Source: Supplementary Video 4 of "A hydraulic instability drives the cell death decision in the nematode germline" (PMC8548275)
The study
The authors measure germ cell volumes and movements of material in the gonad of adult hermaphrodites, and combine this with theory and perturbations to ask why some germ cells become oocytes and others die. The gonad is a tube of germ cells around a shared central cytoplasmic compartment, the rachis, to which each germ cell is connected by an opening (rachis bridge). Germ cells progress from the distal tip towards the proximal turn.

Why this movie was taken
It belongs to the description of the normal gonad. A paralysed, living young adult of strain SWG007 is shown, with no RNAi or other treatment mentioned. The single grey channel is LifeAct::mKate (a filamentous-actin marker), used as the texture for velocity measurements; the strain also carries NMY-2::GFP, not mentioned in this caption. Spinning-disk confocal, one central plane, 10 s between frames; printed clock 00:00 to 09:50 (min:s). Scale bar 20 µm. Distal and proximal are not labelled.

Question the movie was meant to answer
Does material inside the rachis move, and if so, in which direction, how fast, and does this vary along the gonad?

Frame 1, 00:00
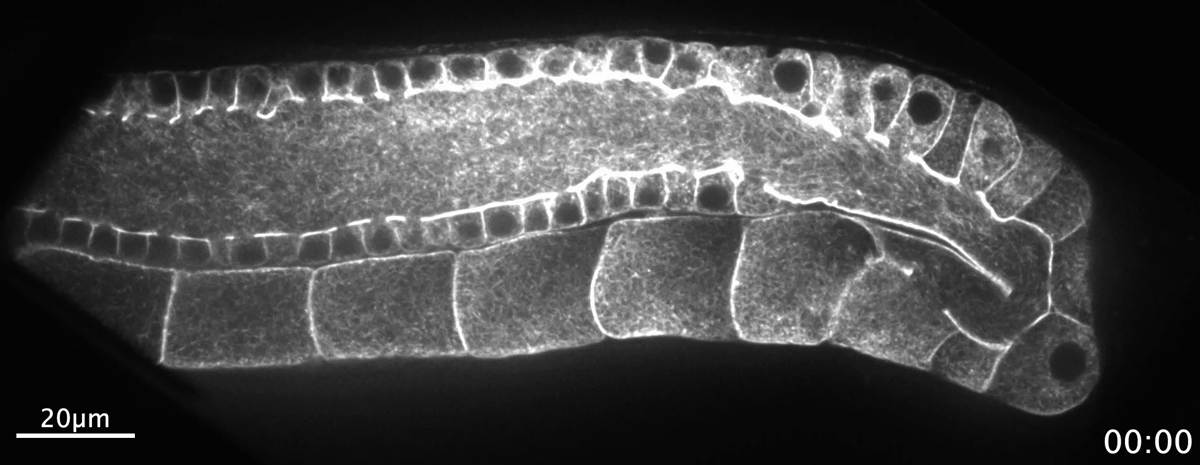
This gonad arm works as a production line for oocytes: germ cells line a common cytoplasmic core, the rachis, and each connects to it through a rachis bridge. From the anatomy, the distal side is probably where the rachis is widest and its germ cells smallest. The arm then narrows toward the bend, and the single file of large, box-shaped cells beneath it would be oocytes returning toward the spermatheca.

LifeAct::mKate marks F-actin most strongly along the rachis lining, where the actin cortex (known from other work to be contractile, with non-muscle myosin II) borders the core and frames the bridges. Gaps in this lining show cells open to the rachis in this plane; one near the start of the narrowing is broadly open. Nuclei exclude the marker and appear as dark discs. Germ cells enlarge toward the bend, though unevenly, with small profiles beside large ones; some of this may reflect where the plane cuts each cell.

The rachis also holds a fine actin meshwork that can serve as a tracer for moving cytoplasm. Near the bend its texture looks drawn out lengthwise, perhaps aligned by flow or by confinement. One frame cannot show movement; the question is whether this material streams toward growing oocytes, and how its speed varies along the arm.

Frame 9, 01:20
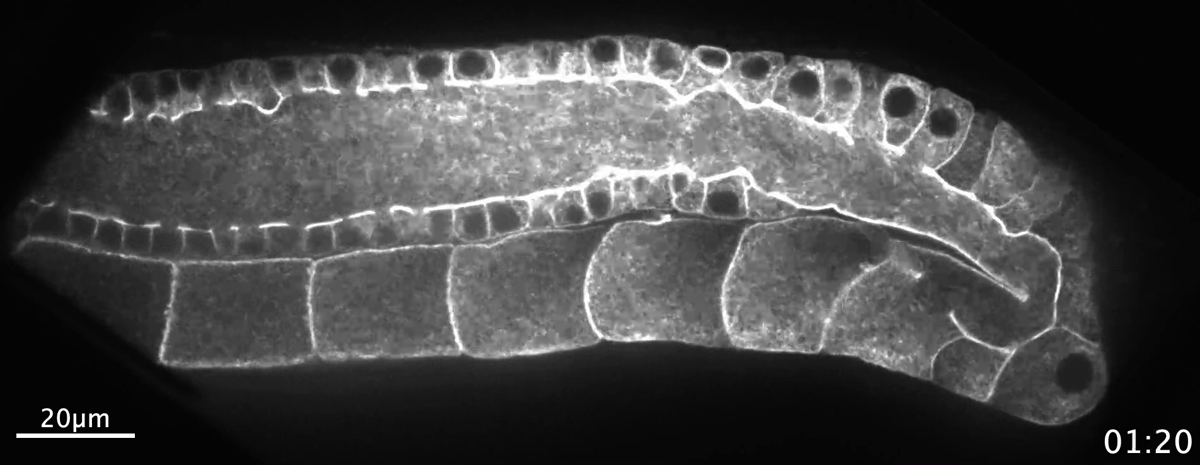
The rachis contents stream toward the bend, carrying cytoplasm from the small germ cells toward the growing oocytes. The actin meshwork can be followed from frame to frame while it moves, at about 0.01 µm/s relative to the neighbouring tissue in the wide distal part, 0.05 µm/s in the narrow part and 0.07–0.08 µm/s just before the bend. Flow of core cytoplasm into enlarging germ cells is known from other work (PMC6053125). Lengthwise strands near the bend fit this axial flow.

The tissue moves too. Large outer-row germ cells creep 3–4 µm toward the bend, while the curved walls of the younger oocytes shift 1–2 µm the other way, toward the older oocytes, and the oldest wall stays put. The rachis still opens directly into oocyte cytoplasm around the bend.

Several nuclei enlarge, shrink or vanish far too fast for growth, so the plane is probably passing through different levels of the gonad. The broad opening at the start of the narrowing persists to 01:10, then the lining spans it at 01:20, better explained by a plane shift than by bridge closure. A small outer-row cell gains a strong actin outline, perhaps a dying cell, or simply its cortex entering the plane.

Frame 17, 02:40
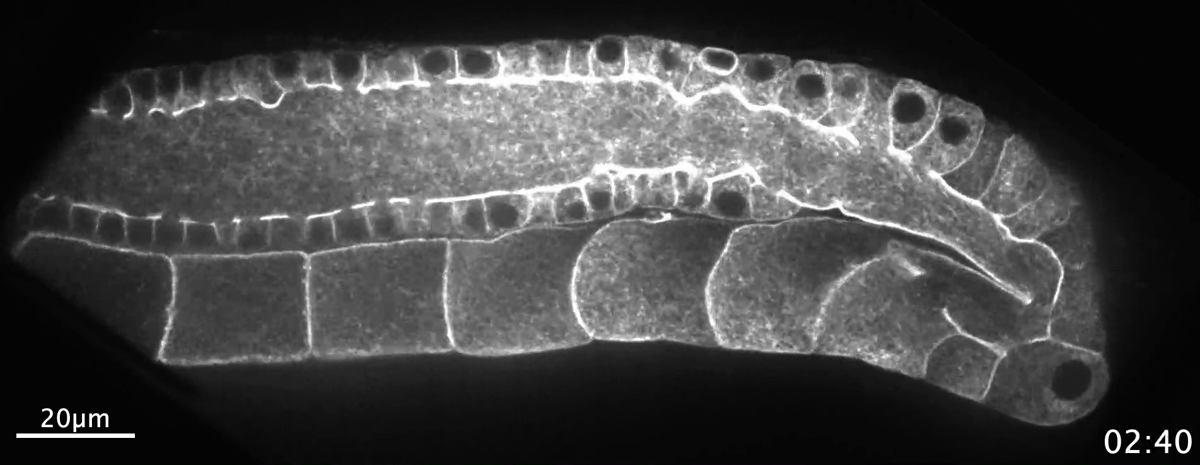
The rachis keeps feeding material toward the bend, while the row of oocytes beyond it is pushed along. Rachis actin moves toward the bend at about 0.04 µm/s relative to its neighbours in the narrow part, but hardly at all in the wide distal part. Just before the bend it seems slower than in the first 80 s; part of that drop may come from the poorer actin texture. The lengthwise streaks at 01:30–01:50 fit this axial movement.

Two of the curved walls just past the bend move about 2–3 µm toward the older oocytes, fastest between about 01:30 and 02:00, while the oldest wall stays put. Meanwhile the larger outer-row germ cells shift by 1–2 µm toward the bend. These opposite movements rule out simple drift of the whole gonad and fit a conveyor turning the corner. The walls bulge toward the older oocytes, probably because cytoplasm entering from the rachis raises pressure on the bend side; a sheath contraction or tilt of the plane could contribute.

The broad opening at the start of the narrowing reappears by about 02:00, supporting a plane shift rather than bridge closure. The strongly outlined outer-row cell stays enclosed, so death or engulfment remains possible but unproven.

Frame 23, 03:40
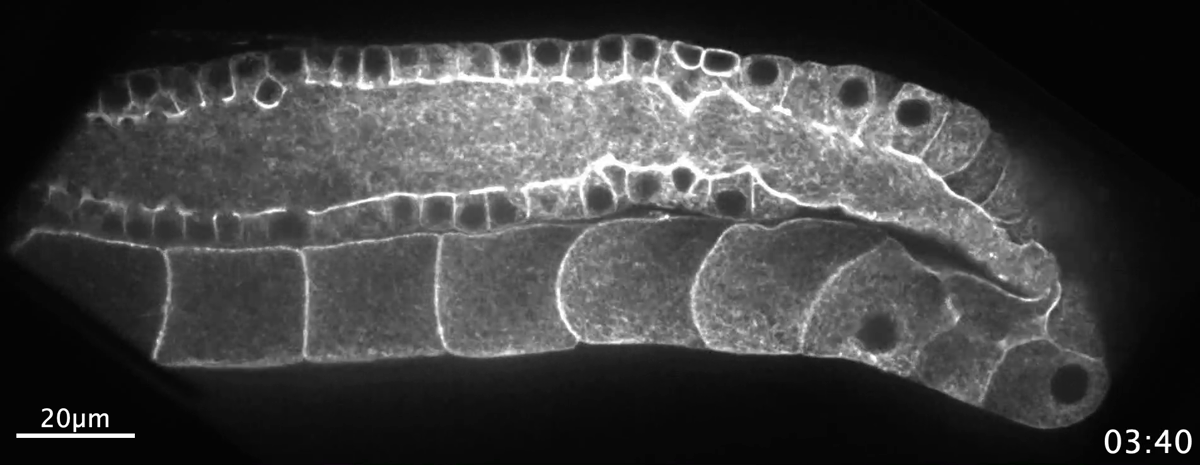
The youngest oocytes keep being pushed away from the bend while the rachis streams toward it. Rachis actin moves bendward at about 0.05 µm/s relative to the tissue in the narrow part and slightly faster just before the bend, against 0.01 µm/s or less distally; the lengthwise streaks that last until 03:30 run along this flow. The three curved walls nearest the bend advance together by about 2–2.5 µm, nearly all of it before 03:30, whereas the older walls move only about 1 µm. The fold at the bend holds its place, so the space behind the moving front grows and the older oocytes are slightly squeezed. Cytoplasm entering from the rachis probably drives this, though sheath tension could add to it. Outer-row germ cells creep under 1 µm toward the bend.

Between 03:30 and 03:40, an oocyte nucleus appears, many germ cells change profile and the rachis end looks closed off, all in one step. That signals a new plane, not the rachis sealing. This level shows a second actin-ringed small cell beside the first, and another ring protruding into the distal rachis. These could be dying or detached cells, or cells cut away from their bridges.

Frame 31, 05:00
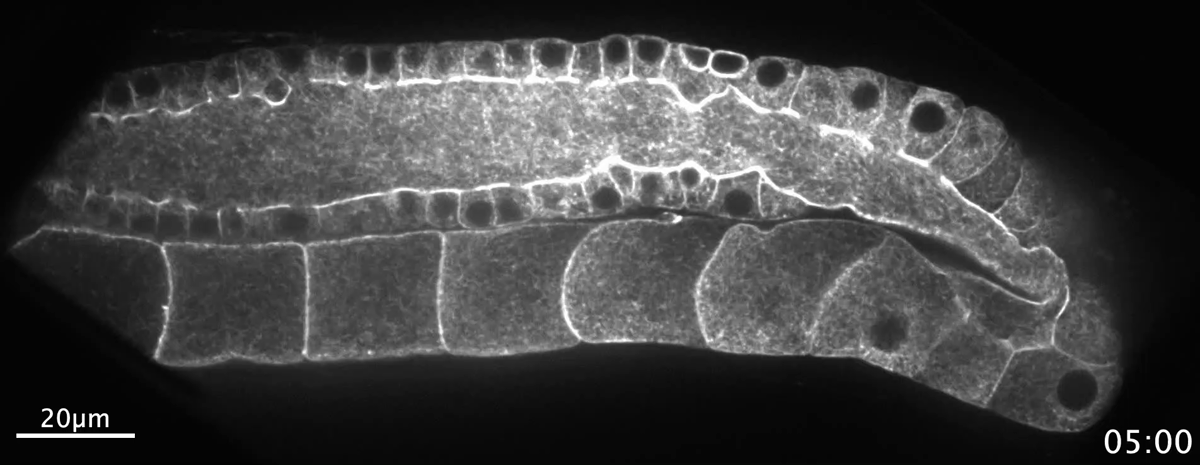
Rachis streaming toward the bend continues while the whole arm lengthens slightly in the same direction. Relative to the tissue, rachis actin moves at about 0.01 µm/s distally and 0.055 µm/s in the narrow part and just before the bend. It slows to about 0.02 µm/s at the rachis end, which looks closed in this plane, so the flow probably turns out of it there. Two actin specks near the fold stay put from 03:40 to 03:50, perhaps because they are cortical.

Between 03:40 and 05:00 the bend and its fold move outward by about 2–2.5 µm, the youngest oocytes and nearby germ cells by about 1.5–2.5 µm, and the older curved walls by under 1 µm, while the oldest wall stays put. Both limbs move the same way, so this looks like sheath relaxation or residual body movement stretching an anchored tube. The older walls give back only a small part of their earlier advance, so inflow from the rachis may still account for most of it.

One large germ cell before the bend gains a visible nucleus, and a gap opens in the actin lining beneath it. A rachis bridge has probably entered the plane, showing that this cell still shares cytoplasm with the core. The ringed small cells persist, without visible engulfment or collapse.

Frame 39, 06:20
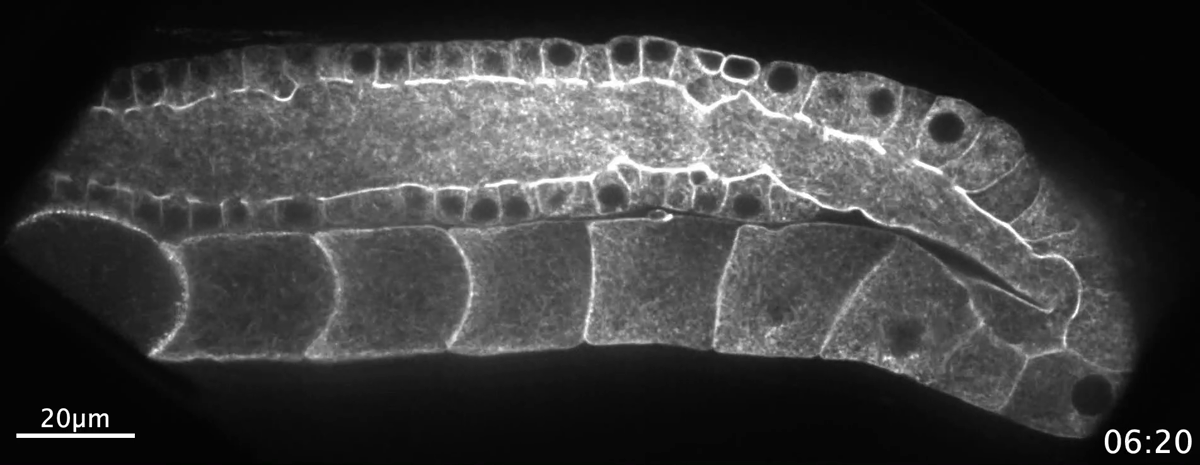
The oldest oocytes now push back toward the bend. Through 05:40 the row is nearly still. By 05:50 the rounded wall of a mid-row oocyte is straightening, and its older neighbour's surface is dented. The fastest change comes at 06:10–06:20, when the three oldest walls bow toward the bend, their middles shifting about 2–3.5 µm in 10 s. The oldest visible oocyte also becomes more dome-shaped.

This is too fast for growth, and the reversed curvature implies that pressure is now higher on the older side. The gonadal sheath, known to contract and push the oldest oocyte out at ovulation (PMC5148669), probably squeezes the row. Rounding of a maturing oocyte could contribute, but no nucleus there shows its meiotic state. The bend and nearby germ cells move outward by about 2–3 µm, so the whole arm yields.

The rachis still streams toward the bend, at about 0.05 µm/s relative to the tissue from the narrow part to the bend until 06:10; near the bend it drops to about 0.04 µm/s as the walls bow.

The ring in the distal rachis now opens into the germ cell row, which speaks against a detached or dying cell there. The paired outer cells stay ringed.

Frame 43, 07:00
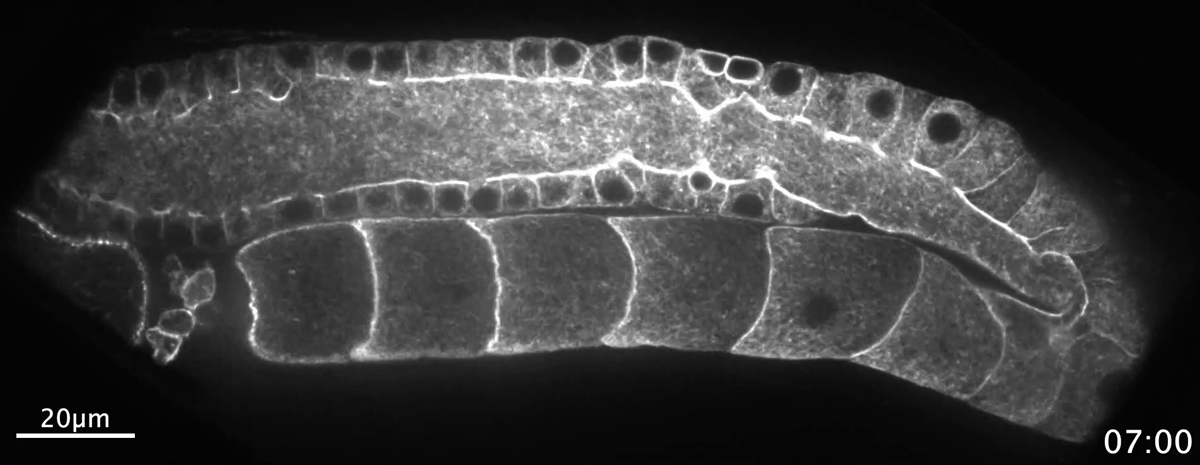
The gonad is probably ovulating: the oldest oocyte detaches from the row and moves away, presumably into the spermatheca. At 06:30 a cleft opens between it and its neighbour, still spanned by fibrous actin that could be stretched cortex or an obliquely cut surface. By 06:40 the two are separate, and by 07:00 the departing oocyte has withdrawn about 7 µm.

The remaining row recoils 5–8 µm toward the bend while the outer-row germ cells hardly move, so this is local shoving, not drift. The oldest remaining oocyte first rounds at its freed face, then flattens and dents there, probably pressed by unlabelled sheath or spermathecal tissue. Sheath contraction and rounding of the maturing oocyte, both known at ovulation (PMC5148669), fit the bowed walls at 06:20.

Rachis streaming falters at the same time. Near the bend it falls to about 0.02 µm/s relative to the tissue, and at the rachis end it stops, with a brief drift backwards around 06:40, while the narrow part upstream still moves at about 0.03 µm/s. The recoiling oocytes may raise pressure at the bend and oppose the inflow.

Small actin-bounded bodies, about 4–5 µm across, appear in the gap from 06:50; they may be pinched-off oocyte fragments or spermathecal cells.

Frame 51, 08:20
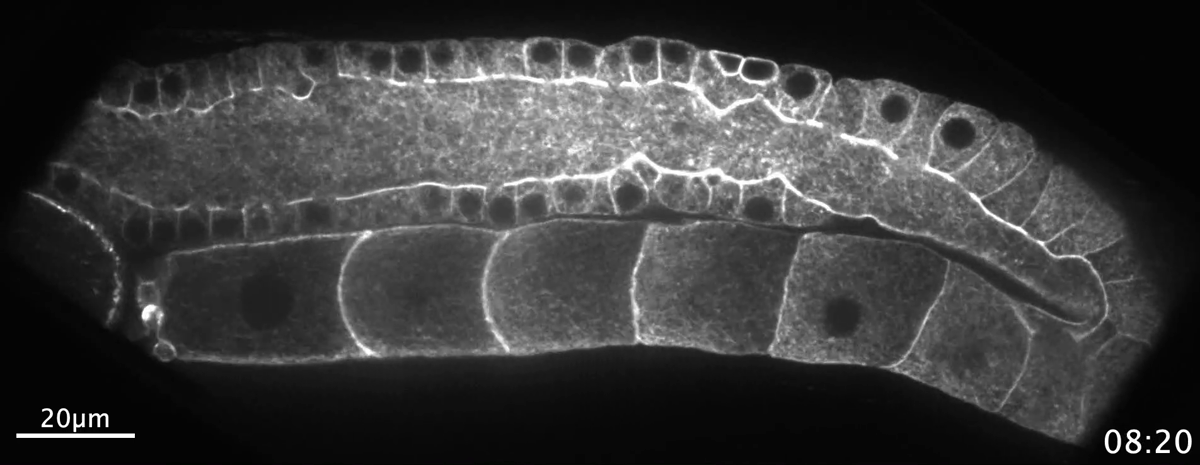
The gonad is resetting after ovulation: the next oocyte fills the space its predecessor left. The oldest remaining oocyte's free face rounds out by 07:30, tapers toward the gap by 07:40 and is blunt again by 08:10, having advanced about 13 µm, mostly between 07:10 and 07:50. The oocyte lengthens from about 21 to 30 µm, too fast for growth, so it is deforming, though a shifted plane may add to this.

The walls behind it reverse in sequence: the first bows toward the gap by 07:40 and the second by 08:10, while the third flattens. Pressure therefore probably drops first at the emptied end, and relief spreads toward younger oocytes. Relaxing sheath could let this happen.

Rachis streaming recovers with this. It stays below 0.02 µm/s near the bend until 07:30, then rises to about 0.03 µm/s there relative to the tissue. Meanwhile germ cells along the arm, distal ones included, move 2–3 µm toward the bend, so most of the raw motion in the rachis is the whole arm shifting.

A nucleus visible from 07:50 suggests this oocyte has not broken down its nuclear envelope, so it is filling the gap rather than ovulating itself. The small bodies round up and are pushed ahead of the oocyte, favouring loose fragments over fixed spermathecal cells.

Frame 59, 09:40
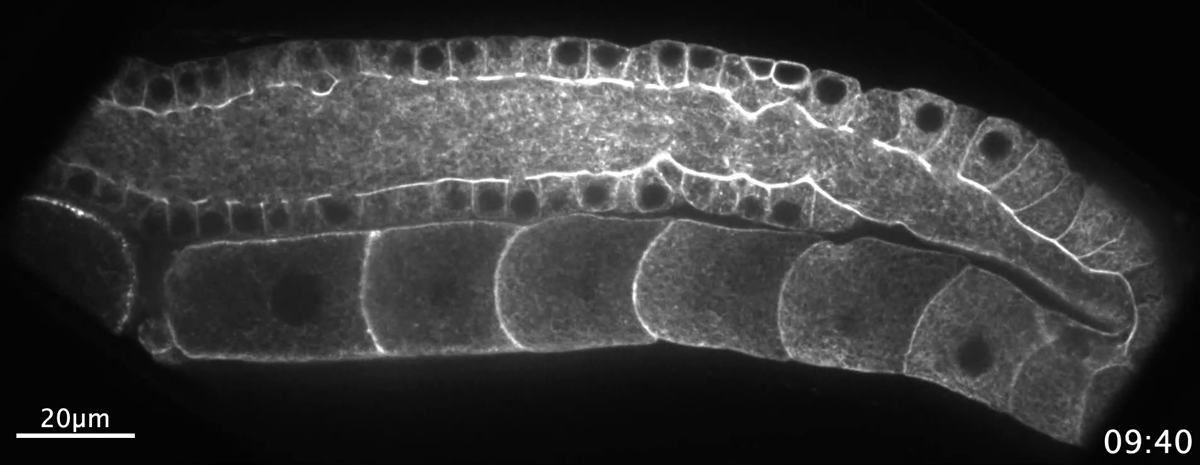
Rachis streaming toward the bend is back at full strength while the last of the ovulation recoil dies away. Raw speeds reach about 0.13 µm/s near the bend, but half of this is tissue movement. Relative to the tissue, the flow is about 0.01 µm/s distally, 0.04 µm/s in the narrow part and 0.06 µm/s near the bend, similar to the speeds before ovulation.

Between 08:20 and 08:50 the third and fourth oocyte walls bow toward the emptied end, while the oldest oocyte flattens after 09:10. The third and fourth walls' rims move about 3–5 µm toward the bend but their middles stay put, so two causes are possible: pressure relief passing along the row, or rims carried by the stretching tube.

The arm keeps lengthening, fairly steadily. Tissue displacement grows from about 3 µm distally to 5–6 µm in the large germ cells and at the bend, as expected if relaxing sheath lets the tube extend.

The oldest oocyte keeps a nucleus-like dark disc, giving no sign of a second ovulation. The actin-rich fragment disappears by 09:00, having left the plane or dispersed. A large germ cell's rachis opening travels with its cell, supporting a persistent bridge.

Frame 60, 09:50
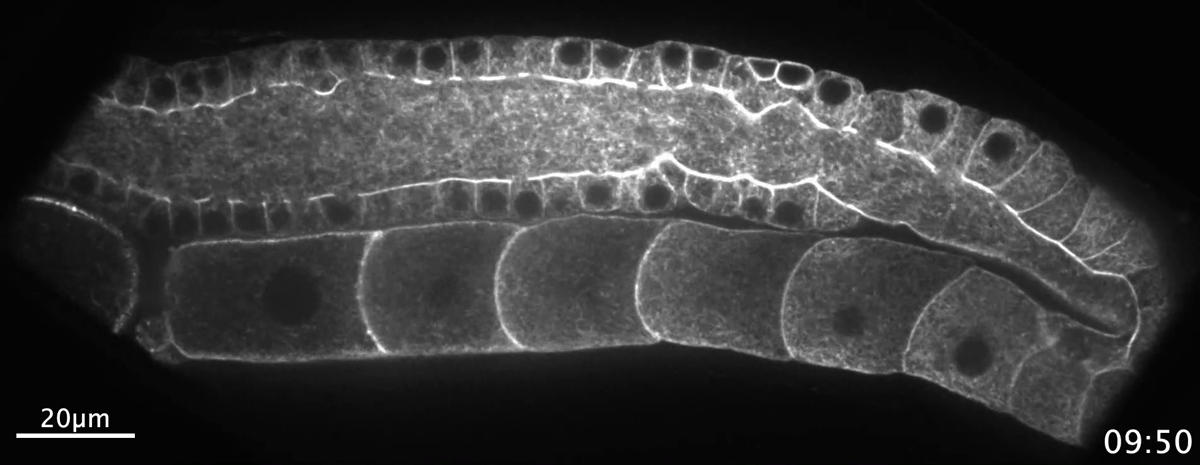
The arm is still settling after ovulation, and the rachis still streams through it. Rachis actin rearranges partly within the interval, yet most of its texture is recognisable 10 s later and has moved toward the bend. Relative to the tissue this is under 0.1 µm in the wide distal part, about 0.5 µm in the narrow part and 0.7 µm near the bend.

Large germ cells and the bend lining creep another 0.5–0.8 µm toward the bend in 10 s, against about 0.4 µm distally, which continues the earlier stretching gradient and fits continued sheath relaxation; a small tilt of the gonad could add to it. Middle and younger oocyte walls shift about 0.5 µm the same way, while the oldest walls hold their place.

The oldest oocyte's dark nucleus shows more clearly, supporting an intact nuclear envelope and no second ovulation yet. A younger oocyte also reveals its nucleus and loses the dent in its upper surface. The plane has probably moved slightly, though relief of pressure could also smooth the dent.

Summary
The gonad arm is an oocyte production line: small germ cells surround an actin-lined rachis and open into it through bridges. Large germ cells follow near the bend, then single-file oocytes. The rachis contents stream toward the bend, slowly where the rachis is wide and several times faster where it narrows. At 00:00 the rachis appears continuous with cytoplasm around the bend. Its later closed end probably reflects a plane shift, not sealing.

From 00:00 to about 03:30 the curved walls of the younger oocytes moved about 5–6 µm away from the bend, probably because rachis cytoplasm entered behind them. Little of this reversed by 05:00, while the arm lengthened slightly. From 05:50, and sharply at 06:10–06:20, the oldest oocyte walls bowed toward the bend. The oldest oocyte separated at 06:30–06:40, probably ovulating, although neither sheath nor spermatheca is labelled. The row recoiled and rachis flow near the bend faltered. The next oocyte advanced into the gap at 07:10–07:50, walls behind it reversed curvature in sequence until about 08:50, and the arm extended toward the bend until the end while the flow recovered. Sheath contraction and relaxation are the likely causes of the shape changes.

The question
Yes, material inside the rachis moves, and it moves from the distal side toward the bend and the growing oocytes. The actin texture keeps enough of its pattern over 10–20 s to be followed. After subtracting the movement of the neighbouring tissue, speeds before ovulation are about 0–0.01 µm/s in the wide distal part, 0.01–0.02 µm/s further along, 0.015–0.04 µm/s at the start of the narrowing, and 0.04–0.075 µm/s in the narrow part and just before the bend. The flow therefore accelerates along the arm, as expected if germ cells add cytoplasm along the way and the channel narrows. Uptake of core cytoplasm by enlarging germ cells is known from other work (PMC6053125). Speeds are not constant: near the bend they fell to about 0.02 µm/s at 06:20–07:30 and returned to about 0.06 µm/s by 08:20–09:40. Late raw speeds of 0.13 µm/s include tissue movement of up to 0.07 µm/s. This is one plane of one animal, the tracer is actin rather than bulk cytoplasm, and I could not follow material securely around the fold into an oocyte. The driving force is not shown.

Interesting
1. Rachis flow near the bend falters as the oocyte row recoils at ovulation, stops at the rachis end, and then recovers. The timing is clear in this one event, its cause uncertain: recoiling oocytes may raise pressure at the bend, or the plane may tilt there. Test: image flow in volumes through several ovulations, with and without reduced sheath contractility.

2. Oocyte walls reverse curvature in order from the emptied end (07:40–08:50). This could be pressure relief spreading along the row, or rims dragged by sheath. The sequence is clear, its cause uncertain. Test: label sheath and plasma membrane and image volumes.

3. Two small outer-row cells keep strong actin outlines and marker-poor interiors, one from about 01:20 and both from 03:40 to the end, set apart from the rachis lining by other germ cells. They are probably dying germ cells: in other work LifeAct is strongly enriched at the cortex of dying germ cells (PMC11376560), which close off from the core (PMC6053125). Neither shrinks visibly here, so confidence is moderate. Test: CED-1::GFP for engulfment, *ced-3* mutants for caspase dependence, and three-dimensional bridge imaging.

